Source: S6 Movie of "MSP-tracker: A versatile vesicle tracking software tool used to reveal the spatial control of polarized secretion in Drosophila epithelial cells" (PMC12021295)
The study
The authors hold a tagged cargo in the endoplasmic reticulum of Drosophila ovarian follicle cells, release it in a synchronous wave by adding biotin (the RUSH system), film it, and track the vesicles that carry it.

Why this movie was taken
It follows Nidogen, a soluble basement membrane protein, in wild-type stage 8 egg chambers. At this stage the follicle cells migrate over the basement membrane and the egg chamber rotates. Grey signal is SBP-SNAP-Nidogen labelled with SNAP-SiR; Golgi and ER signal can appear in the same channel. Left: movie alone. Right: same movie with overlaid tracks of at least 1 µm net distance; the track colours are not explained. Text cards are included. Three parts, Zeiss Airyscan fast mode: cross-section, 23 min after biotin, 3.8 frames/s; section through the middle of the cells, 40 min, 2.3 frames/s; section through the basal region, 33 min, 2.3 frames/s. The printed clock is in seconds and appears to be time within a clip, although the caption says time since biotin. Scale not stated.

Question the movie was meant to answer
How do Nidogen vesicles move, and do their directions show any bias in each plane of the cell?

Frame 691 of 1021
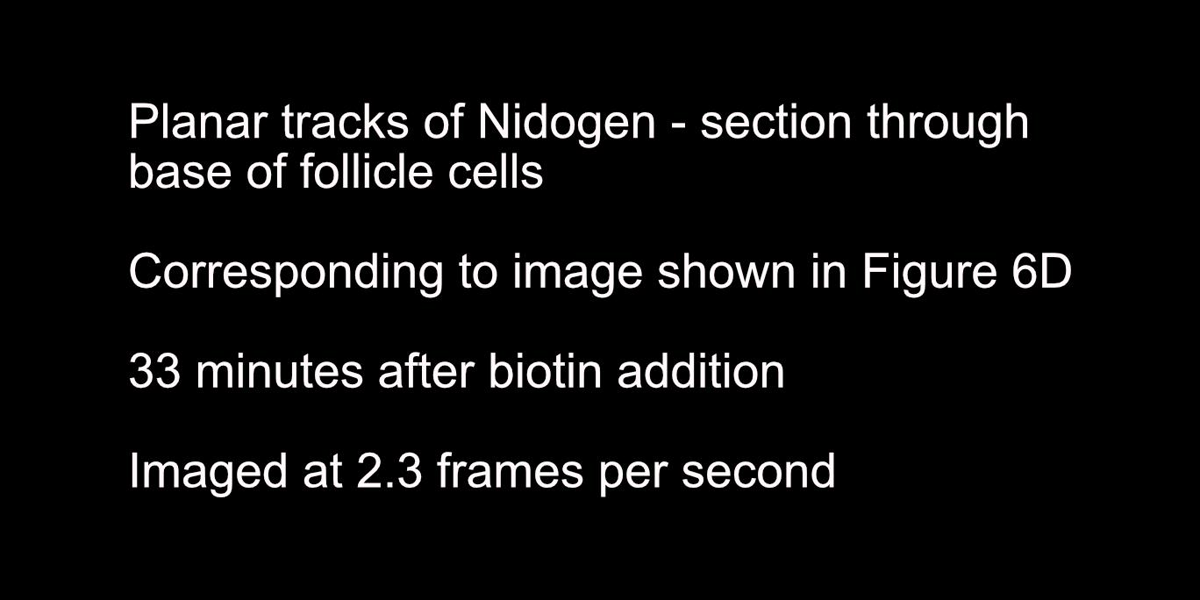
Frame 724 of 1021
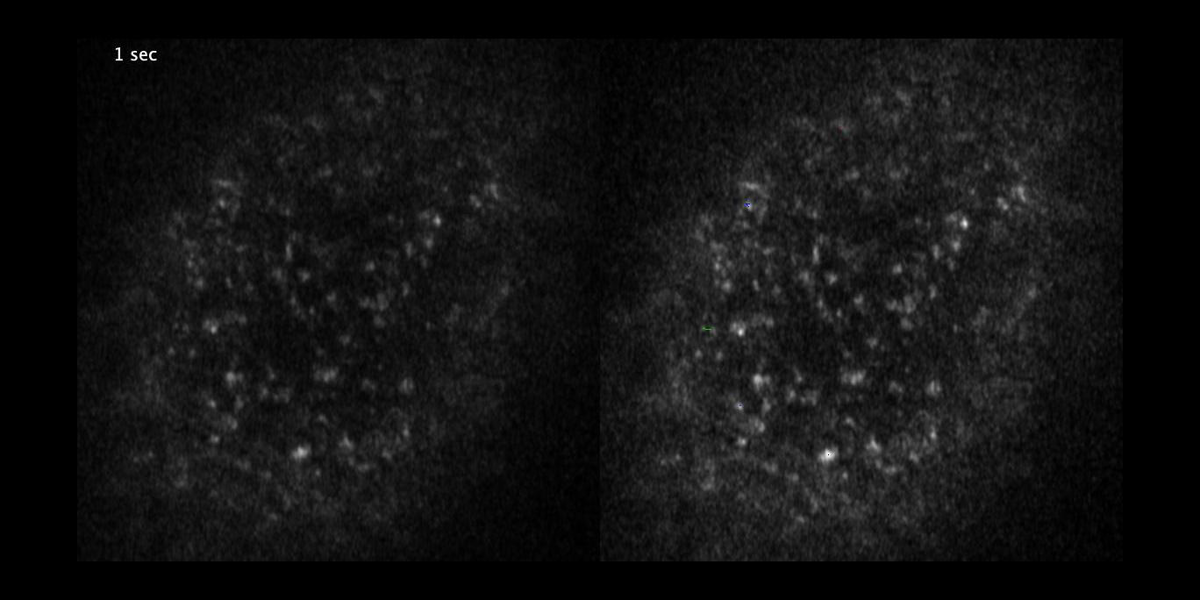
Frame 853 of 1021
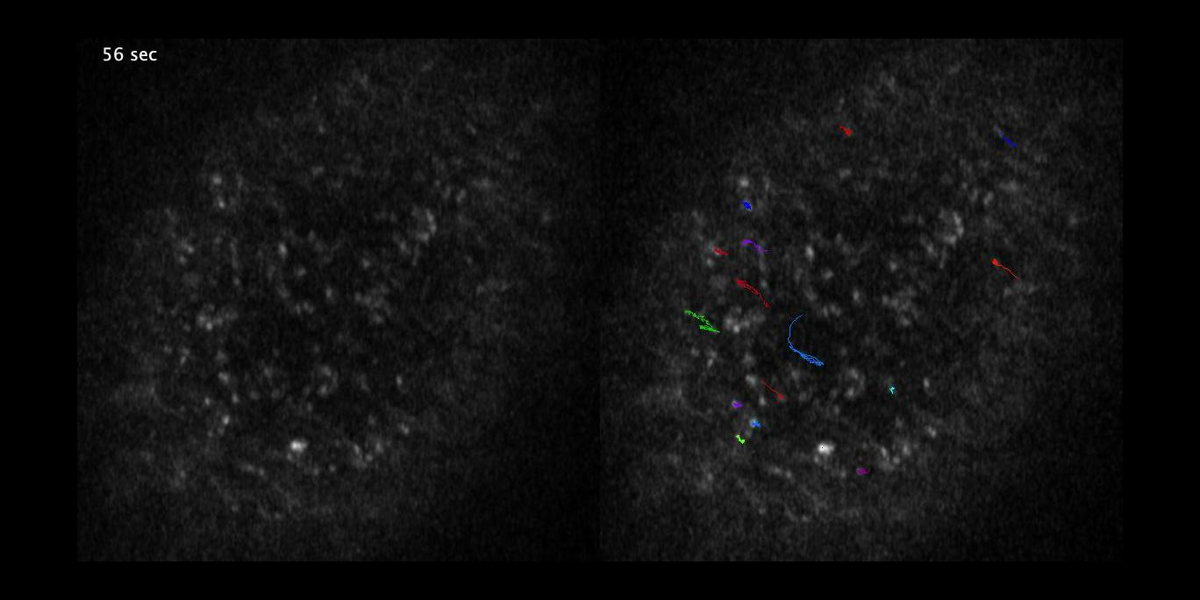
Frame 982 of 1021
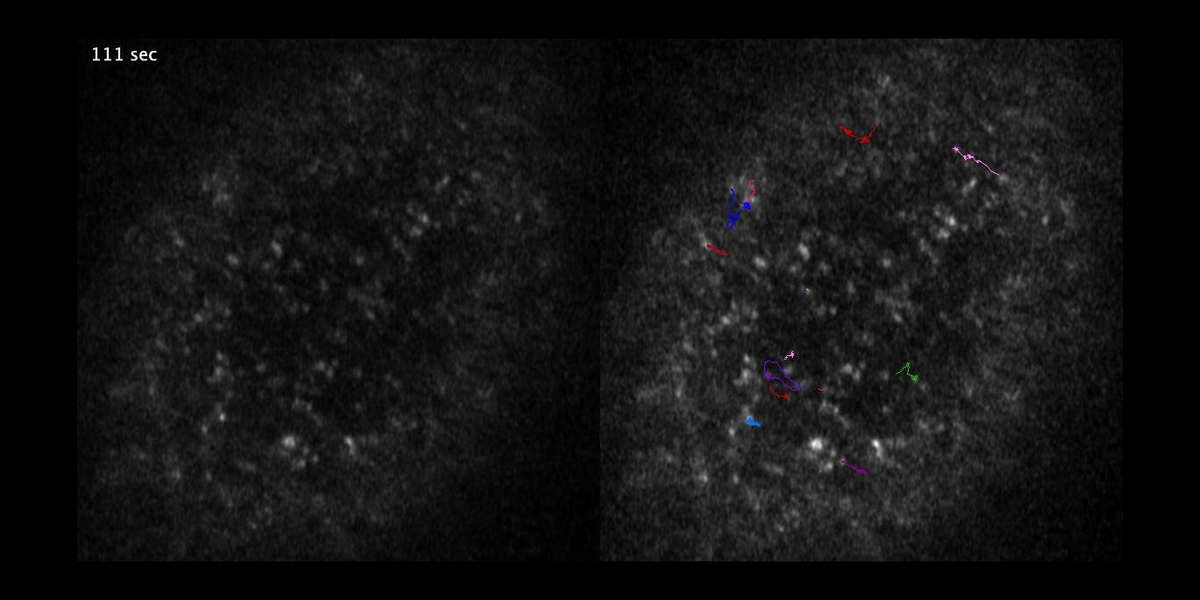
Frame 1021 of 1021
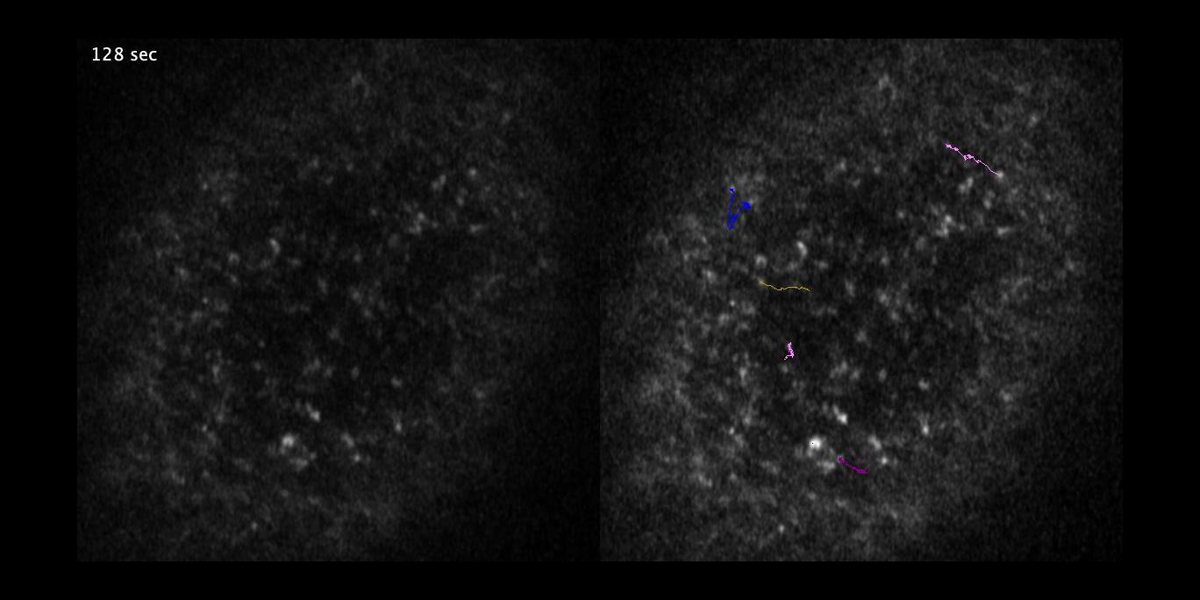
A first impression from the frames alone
Cell migration alone supplies much of a slow carrier's qualifying displacement. One basal track persists from about 15 s to the end and lengthens slowly in the direction in which the brightest patch creeps. By eye the patch moves roughly two thirds as far as this track's final extent. Because displayed tracks need at least 1 µm net, waiting carriers can qualify largely by being carried with the cells. Inference: this adds apparent alignment and a forward bias at the base, matching the lack of a rearward excess. Long waits make this worse, since slow drift accumulates.

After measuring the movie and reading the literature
Moving cells add to an apparent forward bias
In one basal clip the tissue creeps forward at about 0.57 micrometres a minute while cargo is tracked, and in 4 of 9 forward tracks lasting over 30 seconds this carriage by the cells supplies more than half of the displacement that is counted as vesicle movement.

The decisive test, correcting every exported basal track for cell motion, could not be run because the track data were not available. What follows concerns one clip.

During stage 8, follicle cells crawl over their basement membrane. The paper asks whether Nidogen carriers near the base travel preferentially toward the leading edge, and answers yes: 45% against 30%, mean 0.44 µm. The first reader saw a slow basal track lengthen in the direction in which a bright patch creeps.

The observation holds. Patch and tissue move together at 0.57 µm/min, about 1.2 µm over the clip, parallel to the paper's rotation arrow. The speed is plausible for follicle cell migration. Since the filter is 1 µm, a vesicle parked for two minutes could pass it. The reader's track is about half drift and half a real late run. Among 9 resolved leading tracks longer than 30 s, drift supplies over half the displacement in 4, and less in 5. Two of five spots followed in the unmarked panel clearly outrun drift.

The consequence for the bias is suggestive. Of 56 arrows digitised from Fig 6D, 33 have a duration. Subtracting drift lowers the mean from 0.44±0.27 to 0.16-0.26 µm and changes 27 leading:18 trailing to 21-23:19-20; resolved tracks of 30 s or less are 8:8 beforehand. But these means overlap, only 3 of 18 resolved leading arrows cross below 1 µm, and trailing tracks lost below threshold cannot be restored. All 6 resolved tracks over a minute point forward, yet the overlay has 8 such tracks; one of the other two ends to the right, not forward.

Mid-cell tissue drifts too, where the paper finds no significant bias. Overlay tracks there are shorter (mean 15 s, against 25 s basally). Lifetime times drift predicts ~0.09 and ~0.24 µm, against reported 0.11 and 0.44: an inference, not a test. My own tracker lost its forward excess on registration, but it also showed one mid-cell, so it does not represent the authors' curated tracks.

Some directed transport is real, and Rab10 without Nidogen is trailing-biased although a clip of it drifts. The paper registered some sequences; this clip still drifts, and the rebuttal calls drift insignificant while using cell movement to define rotation. I found no tissue-frame analysis. Why carriers linger, whether all long tracks are carriers, and whether the pooled bias changes are untested.

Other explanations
1. Real motor-driven leading-edge transport explains the bias. For: 5 of 9 leading tracks over 30 s are mostly non-drift (one 3.86 µm in 77 s, drift share 19%); a forward remainder of 0.16-0.26 µm survives; the authors report trailing bias for Rab10 without Nidogen (Fig 7F), and a clip of it drifts too, so drift does not dictate every bias. Against: resolved short tracks are balanced (8:8). As sole cause of this clip's bias ~35%; coexisting with drift, likely.
2. The movie was registered before tracking. Methods say some sequences were. Against, for this clip: the overlay movie still drifts and track heads sit on the drifting spots; the rebuttal says the cells' movement in the clip reveals rotation. ~7% here; untested for the other basal movies.
3. Stage or sample drift rather than migration. Direction and speed fit rotation, but pixels cannot separate them. ~10%. Same effect on the tracks.
4. Long tracks are Golgi pieces or linking errors. Untested, ~25%, compatible with the main explanation.

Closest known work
PMC12021295 (source, opened) is the nearest: it reports the leading-edge bias and a registration step for some sequences, and acknowledges cell movement in the rebuttal. Left as new: the measured size of tissue motion in this clip and its share of individual tracks and of the clip's mean.
PMC5507772 (opened at passages): 0.41 and 0.62 µm/min maximum speeds in two manipulated S5-S8 genotypes, making 0.57 µm/min plausible as rotation; no vesicle tracking in the passages read.
PMC12364306 (Fig 6 caption correction): not opened, search opening only.
PMC10939200: abstract only.
Zajac & Horne-Badovinac 2022 was not found in the collection; whether it corrected for migration is unchecked.
That drift biases particle tracks is established knowledge.

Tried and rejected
Independent tracking on every second frame: base 75 leading:13 trailing raw, 23:23 registered (tighter linking 35:2 to 8:8). Rejected as evidence about the paper's bias, because the same tracker gives a strong raw forward excess mid-cell too (36:7, becoming 18:12), where the paper's curated tracks show no significant bias; it mostly sees slow or parked spots. Drift scripts failed at first and were rewritten. Component-only matching was incomplete; hue matching plus hand curation of durations is subjective. Mid-plane arrows were not digitised and the match to Fig 6C's arrow is by eye. Dhc-base overlay extraction ran out of memory. The S7 clips have no rotation arrow, so the direction of their drift relative to the leading edge is unknown. Two final reads were refused because the call limit was reached.

